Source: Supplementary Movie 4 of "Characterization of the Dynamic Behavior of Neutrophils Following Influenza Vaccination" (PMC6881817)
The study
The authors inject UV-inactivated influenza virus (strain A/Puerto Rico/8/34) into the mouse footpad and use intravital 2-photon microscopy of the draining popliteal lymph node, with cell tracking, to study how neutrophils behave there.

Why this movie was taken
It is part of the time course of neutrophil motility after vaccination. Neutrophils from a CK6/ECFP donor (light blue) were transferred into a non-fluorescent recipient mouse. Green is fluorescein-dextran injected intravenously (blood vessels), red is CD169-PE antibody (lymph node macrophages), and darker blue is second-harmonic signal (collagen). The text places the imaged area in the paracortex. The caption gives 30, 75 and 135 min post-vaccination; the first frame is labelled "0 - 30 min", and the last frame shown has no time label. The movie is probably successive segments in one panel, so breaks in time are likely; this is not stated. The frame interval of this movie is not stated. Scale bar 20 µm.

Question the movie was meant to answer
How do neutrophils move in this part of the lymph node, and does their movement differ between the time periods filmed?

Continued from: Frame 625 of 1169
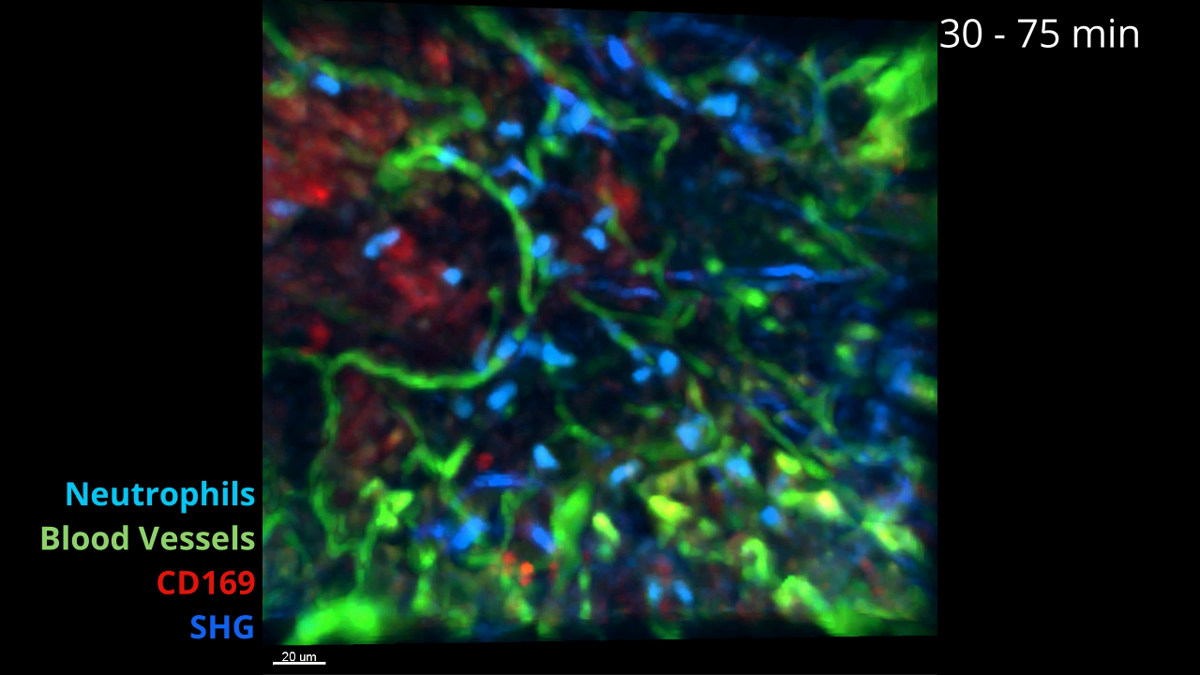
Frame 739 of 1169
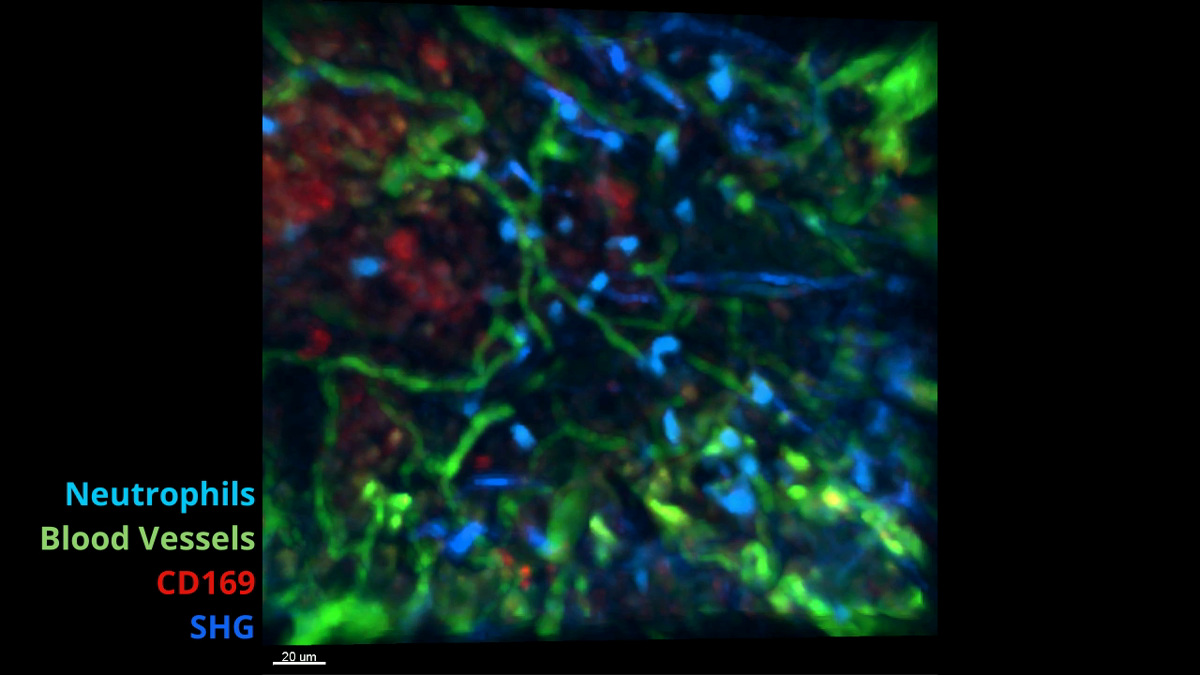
Several neutrophils gather beside a thin capillary in the vessel-poor tissue, then part again. Two neighbours at frame 625 become a chain of three or four by 663, then an irregular clump up to about 28 µm across at 682. It compacts to roughly 14 µm by 720, and by 739 only a curved body remains, with separate cells nearby. A brief local attractant could cause this; elsewhere, neutrophils relay LTB4 during swarming (PMC9038224). Chance meeting or overlap in depth is also possible, and the clump never grows into a sustained swarm.

Other neutrophils linger near CD169 signal: one stays below the central patch from 663 onward. The macrophage-associated cell slides about 10 µm away by 682, weakening my sustained-contact idea, and its rounded neighbour disappears after 720.

The arch's lower end forks and meets the marginal vessel, which restores much of the capillary loop seen in the first segment and supports returning flow. Toward the end of the interval the dextran signal weakens across the field again, so tracer is probably being cleared or bleached.

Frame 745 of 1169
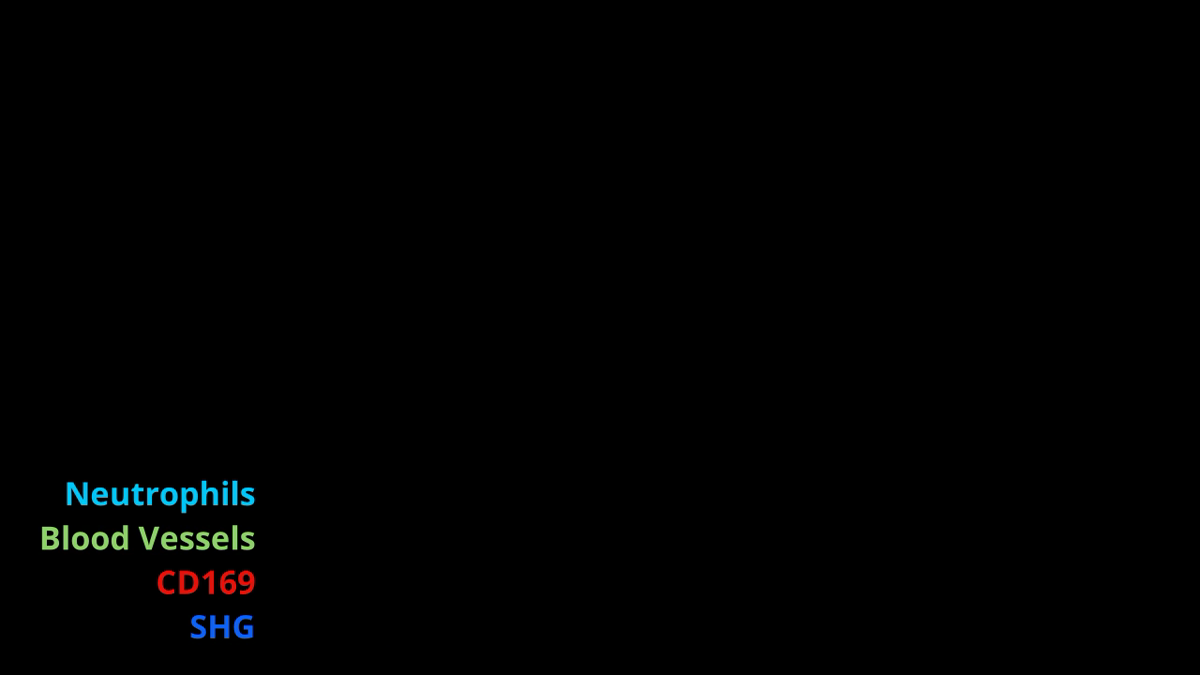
The node gives no new information here: vessels, collagen, CD169-positive cells and neutrophils all vanish together, scale bar included, which no tissue process could do, so the second filmed segment, labelled 30–75 min, has ended. The time label went out just before, as part of the same ending.

In this segment neutrophils were numerous and mostly crawling through vessel-poor tissue, with a minority lingering near vessels or CD169-positive macrophages and one brief cluster that dispersed. That fits cells searching the tissue and pausing at local cues, without a lasting swarm, although the cues themselves are not visible. Compared with the first segment, filmed at the same site, neutrophils were clearly more abundant, so recruitment continued after its start in the first half hour. Too few cells could be tracked earlier to compare motility. Individual cells cannot be matched across the coming break.

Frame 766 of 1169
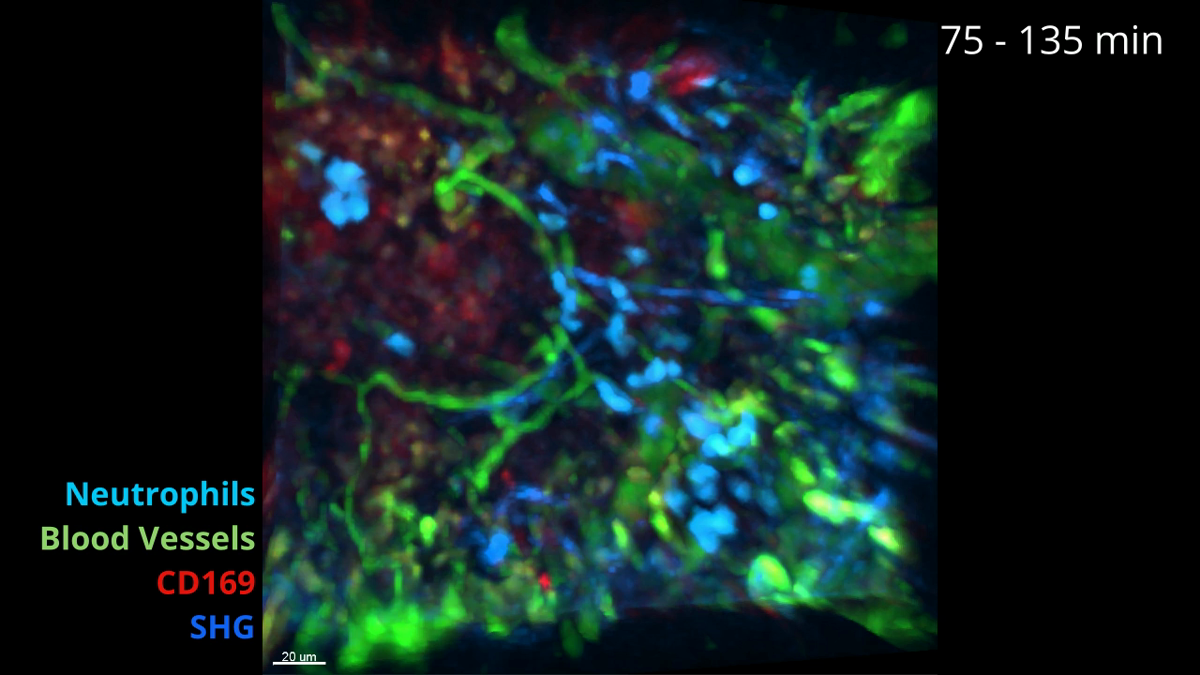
Neutrophils in this third window, labelled 75–135 min, are not just scattered but gathered into several tight groups. In one loose aggregate about 60 µm long, ECFP-bright cells touch in lobed clumps up to about 25 µm across, next to hazy dextran and intensely dextran-bright bodies. A compact clump of perhaps five or six cells sits inside the CD169-rich zone. Others form short chains along the capillary bordering that zone, whether inside it, on its wall or just outside. In other inflamed tissues, neutrophils relay LTB4 and converge into swarms (PMC9038224), so attractant-driven clustering is plausible here, but congestion near an entry site or overlap in depth could look the same.

The dextran-bright bodies, some with CD169 signal, may be macrophages that took up tracer, or short vessel segments. The collagen fibres, arch and marginal vessel recur about 10 µm from their previous places, so this is still the same site and the grouping developed at or around the break. Total neutrophil number is similar to the last segment, about 50, so cells have redistributed more than multiplied. One view shows no motility.

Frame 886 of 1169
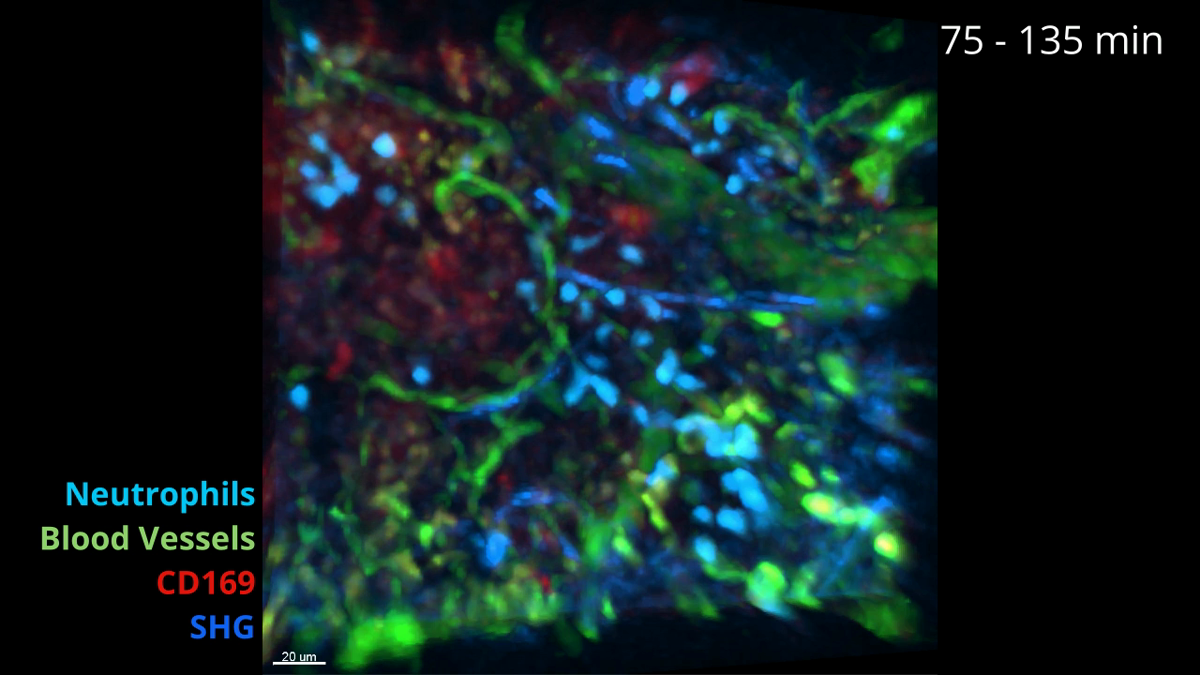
Neutrophils in this window are motile, and their groups follow different courses. In the CD169-rich zone, the compact clump loosens from about frame 806 and sheds single cells, but several members still touch at 886, so its cells are held together only partly, perhaps by a fading local cue. The larger aggregate persists: its upper part stays beside the intensely dextran-bright bodies, while its lower part merges with it around 806, separates, compacts and breaks into two or three bodies by 886. This fits a lasting attractant or adhesive site with cells exchanging around it, but the area the aggregate covers stays near 700–800 µm², so it does not grow and sustained swarming is not shown.

A neutrophil also reaches a dextran- and CD169-bright body by about 806 and remains there, possibly contacting a tracer-laden macrophage, though overlap in depth is possible. The chain at the capillary rearranges into separate cells, many now outside the vessel outline, making simple congestion less likely there. Collagen and main vessels stay in register, so sideways drift does not explain these movements; vessel branches that come and go suggest intermittent flow or small depth changes.

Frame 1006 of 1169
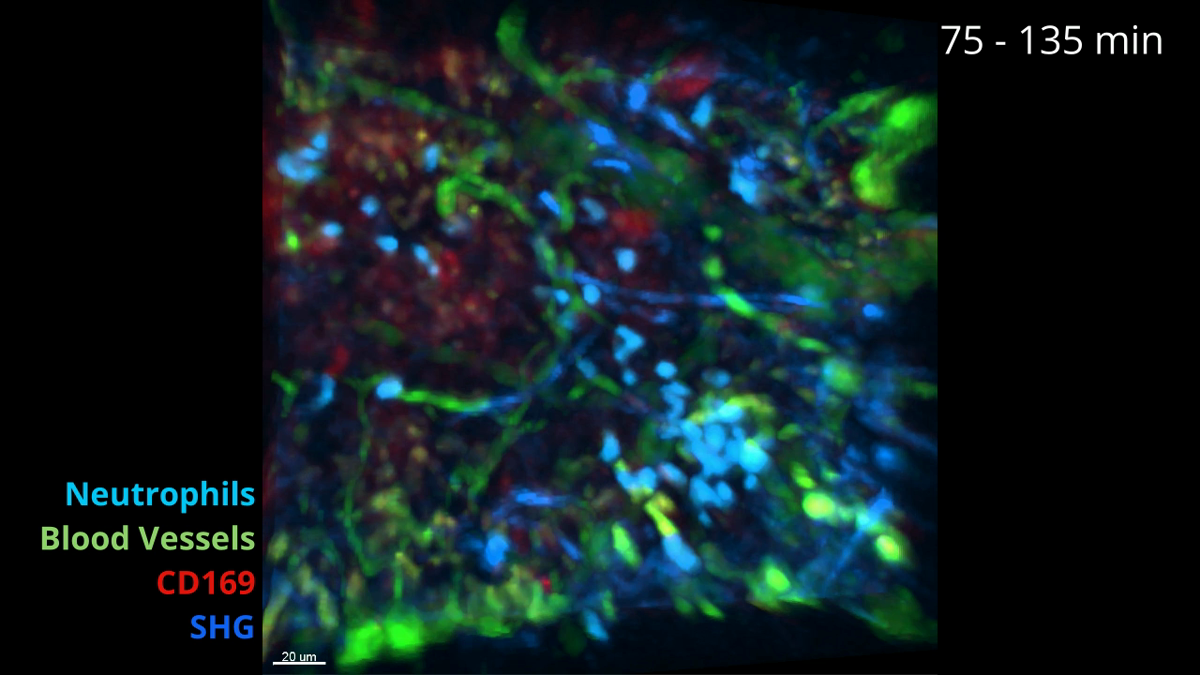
Neutrophils are now building up around the intensely dextran-bright bodies, which looks more like swarming than anything earlier. The aggregate first shrinks, to about 520 µm² of covered area near frame 971, then doubles to about 1,040 µm² by 1006, a many-lobed mass roughly 40 µm across. Neutrophils from the capillary side fill the gap from about frame 946, several lie elongated and roughly parallel at 986, and by 1006 a chain reaches the mass. Over this stretch about eight in ten tracked displacements within 60 µm point toward it, by some 6 µm per five views, whereas just before they did not. A second small group gathers at the neighbouring dextran- and CD169-bright body. This supports convergence on a local cue, probably from tracer-laden macrophages or from neutrophils relaying LTB4, so my point that the aggregate was not growing no longer holds. The bright bodies and collagen stay in register, which makes a depth shift a poor explanation for the growth.

In the CD169-rich zone, neutrophils spread apart instead and move deeper, although a few regroup at its edge.

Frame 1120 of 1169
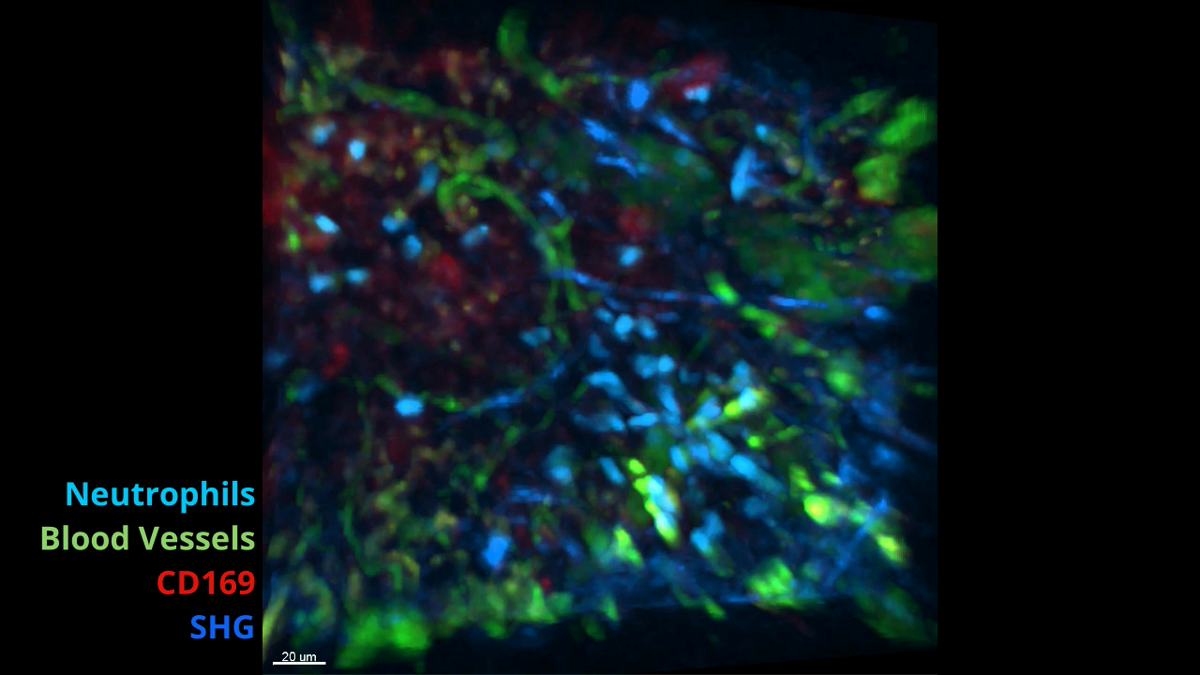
The neutrophil swarm contracts and then comes apart, which suggests that whatever held it together has weakened or moved. It covers less area from about frame 1019 as peripheral cells detach, while its merged core tightens to roughly 25–30 µm around 1055–1069. Cells begin separating by 1082: most tracked displacements now point outward, the largest connected mass shrinks to a small remnant, and by 1120 many elongated neutrophils lie spread over about 70 µm. The long collagen fibre and lower dextran-bright bodies stay in place, so drift is unlikely to explain this. In other tissues and infected nodes, GRK2-driven desensitisation to their own attractants makes swarming neutrophils stop (PMC9038224); fading LTB4 relay is therefore a plausible reason that recruitment ends, but neither is visible here.

A lasting cue now fits only the lower dextran- and CD169-bright body, where neutrophils stay in apparent contact. The upper bright structure changes from an arc to an oblique rod and gains neutrophil signal, so it may be a moving cell, a neutrophil overlapping it, or a vessel crossing focus.

Neutrophils in the CD169-rich zone remain mostly single, about a dozen of them, while one along the capillary advances only about 10 µm.

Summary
After vaccination, virus-exposed macrophages and stroma can release signals that draw neutrophils into the draining node, where they crawl by changing shape. During 0–30 min (to about frame 361), one vessel bend spilled dextran from about frame 205, peaking near 270–290, and ECFP neutrophils then appeared inside that patch and near marginal vessels, reaching roughly ten. During 30–75 min (frames 385–739), about 50 neutrophils were present, many outside vessels and crawling singly; one clump formed and dispersed around frames 663–739. During 75–135 min (from 766), similar numbers gathered in groups; the main aggregate beside dextran-bright bodies was largest near frame 1006, contracted to a core around 1055–1069 and had spread by 1120.

All three segments show one site: the collagen fibres, CD169 pattern and main vessels recur within a few micrometres, or about 10 µm for the last segment. The neutrophil increase therefore reflects recruitment. Blood is the likeliest route, since the first cells appeared at vessels, but no wall crossing is resolved.

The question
Neutrophils move by amoeboid crawling throughout, and their behaviour differs between periods. In 0–30 min few can be followed; one crawled about 23 µm in five views. In 30–75 min most cells wander without a strong shared direction, and a typical cell ends 5–6 µm away after five views. In 75–135 min this falls to about 4 µm, so movement is slower. If each segment's 60 views fill its labelled window evenly, that is roughly 1.5 versus 0.9 µm per minute; the true interval is not stated and projection hides depth. Late movement is also collective in one region: convergence (946–1006, about eight in ten nearby displacements inward), then separation (after about 1073). In the CD169-rich zone, a clump loosens into mostly single cells (766–1120).

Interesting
Dextran leaked at one vessel bend just before neutrophils appeared there, and the adjoining arch then lost its dextran and refilled (about frames 490–650). This could be a transient extravasation site with local flow disturbance; in inflamed muscle, brief local leaks also coincide with neutrophil entry (PMC5976979). Laser injury is an alternative. Confidence is high for the sequence, low for cause. A sham-injected control, an endothelial label and lower laser power would test it.

Neutrophils cluster and then release beside dextran- and CD169-bright bodies. This could be a self-limiting swarm around tracer-laden or dying macrophages. Confidence is high for convergence and release, low for cause. Blocking LTB4 receptors and adding a death dye would test it.

Neutrophils become more common in the CD169-rich zone, from about four to nine during 30–75 min to about a dozen late on, mostly single by then, suggesting delayed entry and dispersal. Confidence is moderate. Three-dimensional tracking with labelled virus would show whether they reach antigen-bearing macrophages. CD169 signal falls steadily along with background, so bleaching is likelier than macrophage loss.

